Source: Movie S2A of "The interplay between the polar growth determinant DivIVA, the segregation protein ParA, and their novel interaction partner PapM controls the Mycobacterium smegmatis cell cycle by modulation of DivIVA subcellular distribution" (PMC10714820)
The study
The authors examine how the chromosome segregation protein ParA and a newly identified partner protein, PapM, relate to DivIVA (Wag31), an essential protein that governs cell extension in these rod-shaped bacteria. They use protein interaction assays, co-production in E. coli, deletion and overexpression strains of M. smegmatis, and live microscopy.

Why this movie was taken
It is the wild-type control in a set of three; the other two movies show strains lacking parA or papM. The cells make mCherry-DivIVA (red) in addition to their normal, untagged DivIVA. Red shows where the tagged DivIVA is; the grey transmitted-light image (DIC in the methods) shows the cells. Single panel. Cells grow in liquid 7H9 medium in a CellASIC ONIX microfluidic plate at 37°C, with a 100× objective. Images were taken every 10 min; the printed clock runs from 0 to 390 min (40 frames). Scale bar 5 µm.

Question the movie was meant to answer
Where is mCherry-DivIVA in wild-type cells as they grow and divide, and how and when does its distribution change?

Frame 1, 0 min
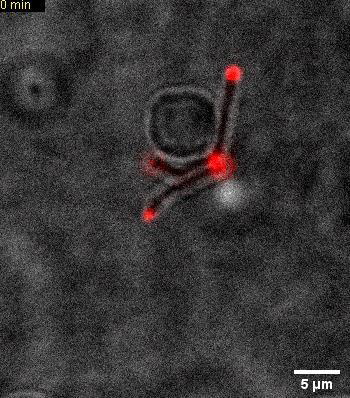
Mycobacterium smegmatis elongates by building new envelope at its poles, not along its side walls, and DivIVA (Wag31) organises this by positioning the wall- and membrane-synthesis machinery. Strong membrane curvature was proposed to attract DivIVA, but in other work it also formed a focus in spherical cells, so curvature may not be required (PMC6644302). The old pole usually grows more, while the pole inherited from the last division starts slowly. Before a cell separates, DivIVA also gathers at the septum, so each daughter receives it at its new pole. ParA, which helps segregate the chromosome, is linked to DivIVA at the pole; the study asks whether ParA and PapM in turn affect DivIVA. This wild type sets the normal pattern, with the caveat that mCherry-DivIVA is made on top of the native protein.

At the start, three rod-like arms, about 7–10 µm long, meet beside a round structure, probably a support of the chamber. mCherry-DivIVA is concentrated at their three free tips and at the shared junction, with no distinct focus partway along any arm, so none shows an obvious septal pool. The junction signal probably combines several adjoining poles, perhaps of sister cells still attached, so its brightness cannot be assigned to one cell. The dimmer, ringed tip is out of focus, so its DivIVA content cannot be compared with the others.

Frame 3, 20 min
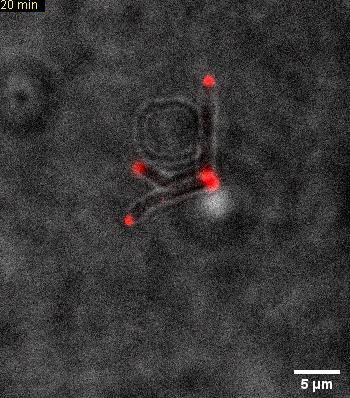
The cells keep their growth machinery at the ends and are probably still elongating. The upper and lower arms each lengthen by roughly 0.5–1 µm between tip and junction in 20 min. That is a plausible rate for polar growth in this species, but part of it is measurement error, because focus changed, the junction was blurred at the start and the cells shifted against the support.

mCherry-DivIVA stays in compact foci at all three free tips. The tip that was blurred at the start now has a clear focus, so it holds a DivIVA pool much like the other poles. The shared junction has resolved into two touching foci, which fits separate poles, or daughters' new poles on either side of a finished septum, better than one assembly. Sharper focus, rather than DivIVA splitting, probably explains the change.

No stable focus has appeared along any arm, so DivIVA recruitment to a new septum is not yet visible. The smaller tip foci do not show loss of DivIVA, since refocusing alone would shrink them.

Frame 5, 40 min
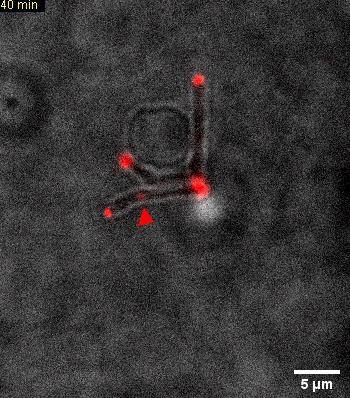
The lowest cell is now recruiting DivIVA to a site between its poles, probably the future septum. A weak mCherry-DivIVA focus, marked by the authors' arrowhead, lies about 4 µm from the free tip and 6 µm from the junction. A barely detectable spot lay near the same position at 20 min, so recruitment may have begun earlier than my last note implied, although that signal was close to noise.

The polar foci remain much brighter, so this cell is adding a site without visibly dismantling its growing ends. In the related Corynebacterium glutamicum, DivIVA reaches the septum probably by binding division proteins, and its membrane-binding residues are not needed for this (PMC12393619). Something similar may bring it here, but the division machinery is unlabelled and no constriction or crosswall is visible. The off-centre position fits the unequal division common in this species.

The other two cells show no such focus. All three have lengthened by roughly 0.5–1 µm, supporting continued polar growth.

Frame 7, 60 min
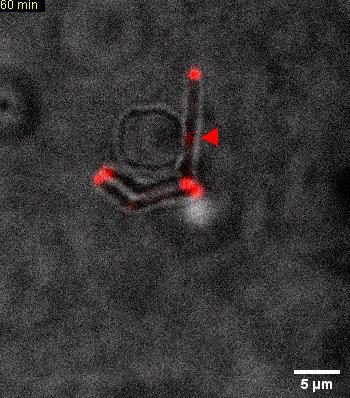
Two cells now appear to be at different stages of division. The upper cell is recruiting DivIVA to a probable septal site: a weak, diffuse mCherry-DivIVA signal, at the arrowhead, lies about 7 µm from the free tip and 5 µm from the junction. A hint was already present there at 40 min, so the site probably gained DivIVA gradually while the poles stayed bright.

In the lower cell, the outer segment held its angle until 50 min, then swung roughly 70° by 60 min to lie beside the middle cell. The hinge coincides with the DivIVA focus. This fits V-snapping, known in mycobacteria, where the outer wall around a completed septum tears suddenly and daughters stay hinged on one side. If so, this septum was more advanced at 40 min than I implied. However, no gap is visible and DivIVA there remains weak, so passive bending against its neighbour and the support is possible; the middle cell is kinked without a focus.

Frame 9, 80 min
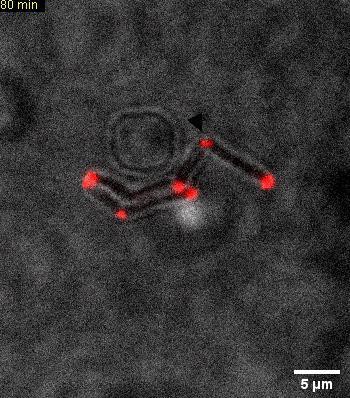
The upper cell has almost certainly separated by V-snapping. It was nearly straight at 60 min, bent about 75° at its DivIVA site by 70 min, then opened only slightly more, to about 90°, by 80 min. The outer daughter swung into open medium with no neighbour to push it, and a sudden turn followed by near rest fits abrupt wall tearing better than gradual bending. The daughters still touch at the hinge, probably held by remaining wall. This also strengthens V-snapping for the lower cell; weak DivIVA was not good evidence against it.

mCherry-DivIVA has become compact and brighter at both hinges. At the upper one the focus is now elongated, perhaps two new poles side by side, though two pools are not resolved. So DivIVA appears weakly before separation and concentrates around or after it, probably as the septal faces become curved poles. These sites remain dimmer than the old poles.

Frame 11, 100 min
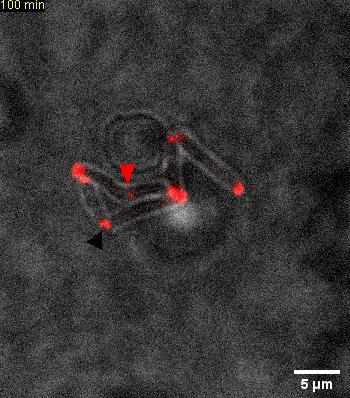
The middle cell is now recruiting DivIVA for its own division, so all three starting cells have done so, at different times. A weak mCherry-DivIVA focus, under the red arrowhead, lies about 6 µm from the free tip and 5 µm from the junction. A fainter haze nearby at 90 min suggests gradual assembly. The site is close to the old kink, but that bend came first, so it does not indicate separation.

At the upper hinge, two DivIVA pools are now resolved, one compact and one dimmer, supporting a new pole in each daughter. The lower hinge shows a bright focus with a faint neighbour in the outer daughter. The inequality could be unequal inheritance or different focal heights.

Both daughter pairs folded further since 80 min, the upper by about 40° and the lower by 25–30°. For the upper pair the initial snap still stands; this slower folding is probably pivoting on remaining wall, helped by growth or flow. The lower hinge had held its angle from 60 to 80 min and carries the authors' black arrowhead only now. If that mark dates separation, the swing at 60 min may have been bending, or a tear whose two new poles became distinct later.

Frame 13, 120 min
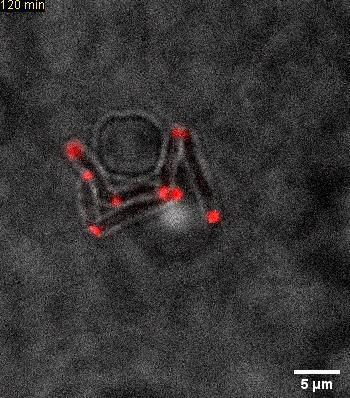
The middle cell keeps loading DivIVA onto its probable septum. The weak mCherry-DivIVA signal of 100 min has become a compact, clearly brighter focus, repeating the weak-to-compact sequence of the first two divisions. Over the same 20 min the cell's bend deepened from about 30° to 60° near this focus. This could mean that the wall is already parting, but the bend grew over both intervals and curves around the round support, so mechanical bending before separation is equally plausible. No gap or paired pools are visible.

At the upper hinge the two DivIVA pools now look similar in brightness, which suggests that focus explains much of the earlier inequality. Those daughters folded from about 45° to 20–25° apart and remain attached.

Cells are probably still elongating: the outer upper daughter and the inner lower daughter each gained roughly 1 µm, although tilt adds uncertainty. All old poles keep strong DivIVA while the new sites fill, so building septal pools does not visibly empty the growing tips.

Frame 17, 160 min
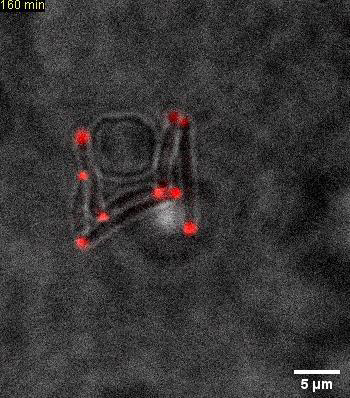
The middle cell has probably separated too, but without a visible snap. Its bend rose in steps from about 60° to 97° by 150 min, then nearly stopped, while a curve around the support became a sharp corner at the DivIVA focus between two straighter segments. That fits daughters hinged at a split septum better than an intact cell bending. The support may have slowed the opening. The black arrowhead at 150 min probably marks this separation, though the daughters' new poles still appear as one focus.

The upper daughters' two new-pole foci now lie about 1 µm apart, clearly in separate cells; their dimming is probably defocus. A dim third pool has also emerged at the old junction, supporting three cells with poles meeting there.

Growth continues: the outer upper and inner lower daughters each gained about 2 µm, reaching nearly 12 µm. Their mothers showed septal foci at 10–12 µm, yet neither does, so DivIVA remains polar after birth, and length alone does not predict recruitment.

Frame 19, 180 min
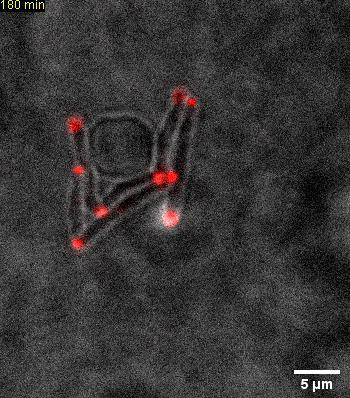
The six daughters all keep elongating, and one may be preparing its next division. Each cell gained roughly 0.6–1 µm in 20 min, small and large siblings alike, while mCherry-DivIVA stayed at the poles. Young poles therefore retain DivIVA after separation, although I cannot tell how much growth each end contributes.

In the inner lower daughter, now about 12.5 µm long, a very faint, diffuse mCherry-DivIVA patch has appeared near mid-cell, about 6 µm from either end. It resembles the first stage of earlier septal recruitment, but it is near noise and needs to persist. The outer upper daughter is just as long and shows no such patch.

The upper pair has folded almost parallel, with new-pole foci about 1.5 µm apart, consistent with separate cells sliding side by side. The middle hinge opened only slightly further; its focus is somewhat elongated but unresolved. The poles crowded at the old junction now overlap, so the dim third pool cannot be picked out separately.

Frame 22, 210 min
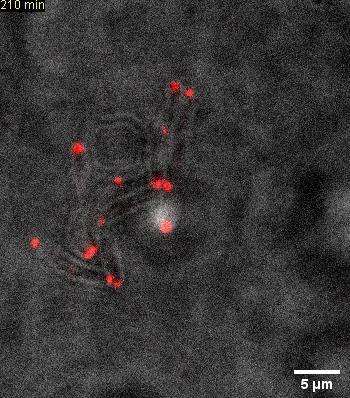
The inner lower daughter has probably divided by V-snapping. The mid-cell patch at 180 min was real: mCherry-DivIVA formed a weak focus by 190 min (arrowhead) and was compact at 200 min, when the cell was still nearly straight. By 210 min the cell had bent about 70° there, with segments of roughly 7 and 7.5 µm. Its outer sister, still hinged to the moving half, was carried through a similar angle, as expected if one wall tear swung both. That sister carries a very faint patch near mid-cell, too close to noise to call recruitment. Two pools are now resolved at that older hinge.

The inner upper daughter is now recruiting DivIVA near mid-cell, faintly at 200 min and compactly at 210 min. Its outer sister, almost 15 µm long, shows no such focus, so septal timing still does not follow length alone.

The inner middle daughter's pole has slid about 4 µm from the old junction, taking its DivIVA with it. That confirms the third junction pool seen at 160 min. The focal shift at 210 min prevents comparison of focus brightness.

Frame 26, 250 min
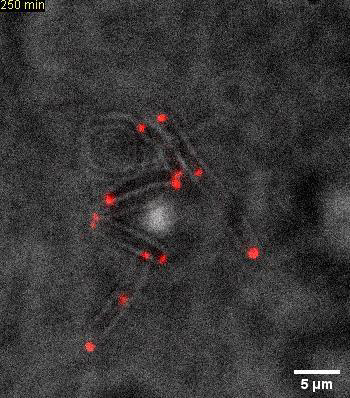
The inner upper daughter has probably divided by V-snapping: nearly straight at 210 min, it bent about 65° at its DivIVA focus by 220 min, swinging the inner half away, then opened more slowly to about 105°.

The outer sisters are now following later. mCherry-DivIVA builds up near mid-cell in the outer lower daughter, where the faint 210 min patch is clear by 220 min, and in the outer upper daughter from 230 min (red arrowheads). Both stay nearly straight across these foci, so separation is not yet visible. The outer upper cell is about 18 µm long, with its site 7 µm from the newer pole, showing again that sisters differ in septal timing and that length does not set it.

The inner lower hinge now resolves into two weak pools, supporting separate new poles. The black arrowhead at 240 min may date that separation later than I did.

The middle pair's hinge resolves into two touching pools by 230 min, and its outer daughter shows a small, faint DivIVA focus near mid-cell at 240 min, probably a new septum. Its persistence cannot be tested: the pair, outlines included, is gone by 250 min, so it was probably carried away rather than losing DivIVA.

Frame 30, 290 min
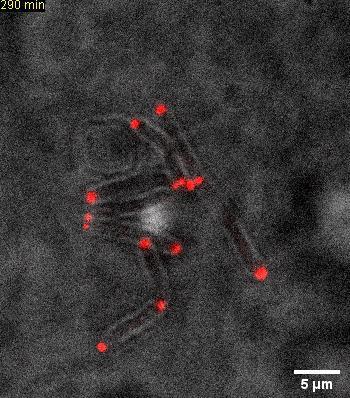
The two outer sisters, both carrying septal DivIVA, now part ways. The outer lower cell bends steadily at its focus, from about 10° to 30°, 50°, 60° and finally 70° by 290 min. This could be slow hinging after wall splitting, but growth against poles held by the chamber or neighbours could also buckle an intact cell. No abrupt snap or paired pools settle it.

The outer upper cell stays within about 5° of straight, although its focus has persisted for an hour and it has reached nearly 21 µm. DivIVA at a septum therefore does not predict prompt bending. In other work, M. smegmatis daughters sometimes separate while staying aligned, more often when turning is resisted (PMC4999543), so a straight outline does not prove that the wall is intact. Using that focus as a landmark, both sides gained about 1.6 µm, which suggests extension toward both ends, though septal growth and tilt could contribute.

The pools beside this cell resolve into three, fitting the two new poles of the divided inner upper daughter plus the adjoining inner lower cell's pole. At the older lower hinge, the poles slide from 2 to 3.4 µm apart, each keeping its DivIVA as the cells grow past one another.

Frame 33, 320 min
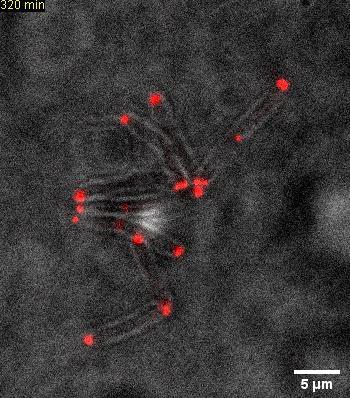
The outer upper cell, which had stayed straight, has almost certainly divided by V-snapping: its outer half swung about 80° into open medium between 290 and 300 min, then only about 25° more by 320. Its septum therefore carried DivIVA for about 70 min before the daughters visibly parted, although an earlier, straight separation cannot be excluded.

The freed outer daughter, about 13 µm long, already shows a small mCherry-DivIVA focus near mid-cell at 310 min, which persists at 320. The next septum probably started early because the cell's internal cycle had continued while the daughters stayed aligned.

Both daughters of the inner lower cell also recruit DivIVA, one by 310 and the other by 320 min, about 5 µm from each newer pole. They were born around 210 min, so the interval from separation to recruitment varies widely.

The outer lower cell opens from 70° to 90° at an elongating focus. Together with the authors' black arrowhead at 300 min, this favours slow hinging after separation over the buckling I considered.

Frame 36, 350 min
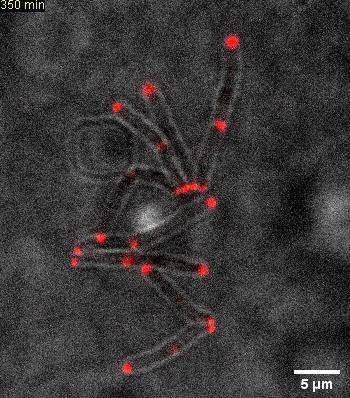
Most of the microcolony is now preparing to divide again. Six of the eight visible cells carry mCherry-DivIVA between their poles. Both daughters of the inner upper cell recruit it by 330 min, and the outermost lower daughter does so by 340 min, about 5 µm from its newer pole and only some 40 min after its probable birth. Its sister shows at most a trace, so siblings can differ. The two inner lower daughters lengthen by 1–1.4 µm on each side of their septal foci, so they still grow toward both poles.

In the inner upper cell's swung-away daughter, the bend at the weak septal focus rises from about 30° at 340 min to 85° at 350 min, moving the adjoining inner lower poles over 4 µm. This could be V-snapping, but the cell arches around the support and the whole cluster shifts, so neighbours may have bent it intact.

The outer lower hinge now begins to resolve into two pools, strengthening the case that separation preceded its slow opening.

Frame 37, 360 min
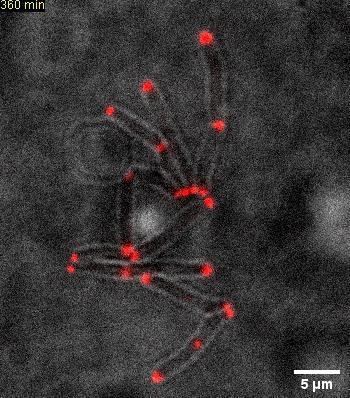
The inner upper cell's swung-away daughter has probably separated. Its bend rises from about 85° to 110°, and the support curve has become a sharp corner at the weak DivIVA focus between nearly straight segments. A fast turn followed by slower folding matches the earlier V-snaps, so I now favour separation over the passive bending I considered. Paired pools are still unresolved. The segment's pole has swung about 3 µm beside the inner lower cell's septal focus, so that bright pair is two cells meeting, not extra DivIVA recruitment.

The outer upper daughter also starts to bend at its septum, from about 5° to 20°, too little to call separation.

In the outer lower pair, the outermost daughter's septal mCherry-DivIVA becomes compact and brighter. Its sister's trace persists near mid-cell, so it is probably recruiting DivIVA too, only later. This pair turns as a unit, with its hinge angle nearly unchanged, suggesting that neighbours or flow carried it.

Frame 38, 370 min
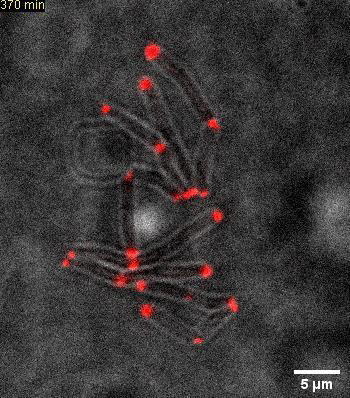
The outermost lower daughter has almost certainly divided by V-snapping. It was bent only about 10° at its DivIVA focus at 360 min, but is now bent about 75°, its outer half having swung through open medium back toward its sister. The cell folded at the focus while its older hinge kept its place, so being carried by the pair does not explain the turn. DivIVA first appeared there by 340 min, so this septum parted within about 30 min, against more than an hour in the outer upper cell. The hinge focus looks smaller and shows no paired pools.

The sister's trace is now a small, compact mCherry-DivIVA focus near mid-cell, confirming that it recruits DivIVA later.

The outer upper daughter bends further, from about 20° to 50°, away from any visible push. Its septum has probably begun to part, though more gradually, and the outer half is itself curved.

One inner lower cell also bends slightly at its septum, from under 10° to about 20°, too little to call separation.

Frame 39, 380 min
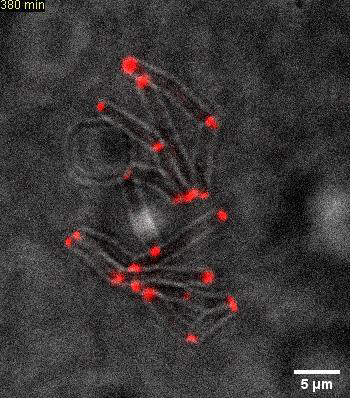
Most of this interval is slow folding at sites that have already parted or may be parting. The inner upper cell's swung-away daughter folds from about 115° to 140° at its weak DivIVA focus, too sharp for an intact rod, so separation is now nearly certain. Its pole has swung 2.5 µm off the inner lower cell's septal focus, confirming that the bright pair was two cells meeting.

The outermost lower daughter opens only from about 75° to 85° after its snap, bringing its outer pole near its sister's. The outer upper daughter bends from 50° to 60°, with its outer half still arched. Both hinges remain single mCherry-DivIVA foci.

Both inner lower cells bend about 15–20° further at their septa. I described only one at 370 min. Their hinged inner halves turn together, so one parting septum could carry both, but pushing by neighbours is equally possible.

The outer lower sister keeps its small mid-cell focus, supporting a later, still undivided septum.

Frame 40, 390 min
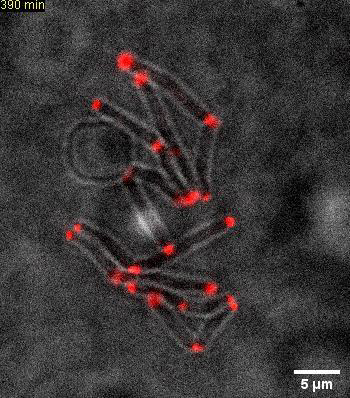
Another cell probably begins a septum: the outer upper cell's inner daughter shows a weak mCherry-DivIVA focus about 5 µm from the crowded poles and 9 µm from its other end. A fainter, diffuse haze lay at the same site at 380 min, so DivIVA is probably gathering gradually, as at earlier septa. The cell was born around 300 min, so recruitment comes 70–80 min after its sister's. Focus has sharpened, so the gain in brightness cannot be measured.

Elsewhere, hinges mostly settle. The outermost lower daughter opens from about 85° to 98°, and the inner upper cell's swung-away daughter folds slightly further, while the outer upper daughter stays near 60°. The inner lower cells rotate with almost unchanged bends, leaving separation unresolved. The outer lower sister bows by about 25°, but as a broad arc rather than a corner at its focus, so neighbours are probably bending an intact cell.

Over the movie, wild-type DivIVA stays at growing poles, gathers gradually at septa before visible separation, and passes to the daughters' new poles.

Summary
*M. smegmatis* extends mainly at its poles, where DivIVA organises envelope synthesis. Division must therefore split the cell and give both daughters a DivIVA-bearing new pole. The three starting cells carried mCherry-DivIVA at their ends. Weak foci then appeared between the poles at about 40 min (lower), 60 min (upper) and 100 min (middle), while the old poles stayed labelled. The upper cell almost certainly separated by V-snapping by 70 min. The lower cell swung at its focus by 60 min, but the authors mark that hinge only at 100 min, so its separation is less well dated. The middle cell opened more slowly by 150 min. Several hinges later resolved into two pools.

The daughters lengthened, and second-round foci appeared from about 180 to 240 min. Separations followed from about 210 to 300 min, some abrupt and others slow. The middle pair left the field after 240 min. From 310 min the remaining cells began a third round, with a clear snap at 370 min. By 390 min several septa were labelled but not visibly parted. DivIVA thus recruits to septa repeatedly without visibly emptying the poles.

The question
In wild type, mCherry-DivIVA stays at the poles as cells grow, forms a weak and then compact focus at a future division site, and remains with both daughters as new-pole pools. The movie answers this clearly in outline: polar pools at 0 min, a first septal focus at 40 min, hinge foci at 80 min, paired pools at 100 and 210 min, and many septal foci at 350 and 390 min. The timing answer is partial. The first clear focus precedes visible bending by about 10 min to over an hour. If the authors' red arrowheads mark first septal DivIVA and their black ones separation, six cells took 20–70 min; three sites marked in the *parA*-deletion movie took 80–100 min, too few to compare firmly. No wall or membrane marker shows septum closure, and focus shifts limit brightness comparisons. Added tagged DivIVA may alter amounts, and this control alone cannot show what ParA or PapM contributes.

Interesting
1. The time from septal DivIVA to visible separation varies. The outermost lower cell parted about 30 min after recruitment, while the outer upper cell took about 70 min and grew to about 21 µm. Wall cutting may be regulated separately from DivIVA arrival, or the long cell may have separated earlier without bending, since M. smegmatis daughters can part while aligned (PMC4999543). I am confident of the variation, not the cause. A membrane dye, FtsZ and the hydrolase RipA could be imaged together, then RipA depleted.

2. The outer upper daughter had a new septal focus about 10 min after visible separation. Its cell cycle probably advanced before the daughters visibly parted (moderate confidence). A replisome reporter with a membrane dye could test whether replication and septum closure precede snapping.

3. Sister order differed. Inner daughters recruited first in two early pairs, while in the middle pair only the outer daughter showed a focus, faint and in one frame. The daughters that probably kept the older pole recruited first in two later pairs, one sister's focus being seen only weakly in the last two frames. Other work finds that old-pole daughters are larger and grow faster (PMC5871693), which would fit the later pairs. Pole age, crowding or chance could explain the difference (low confidence). Pulse-labelled walls would establish pole age across many uncrowded lineages.

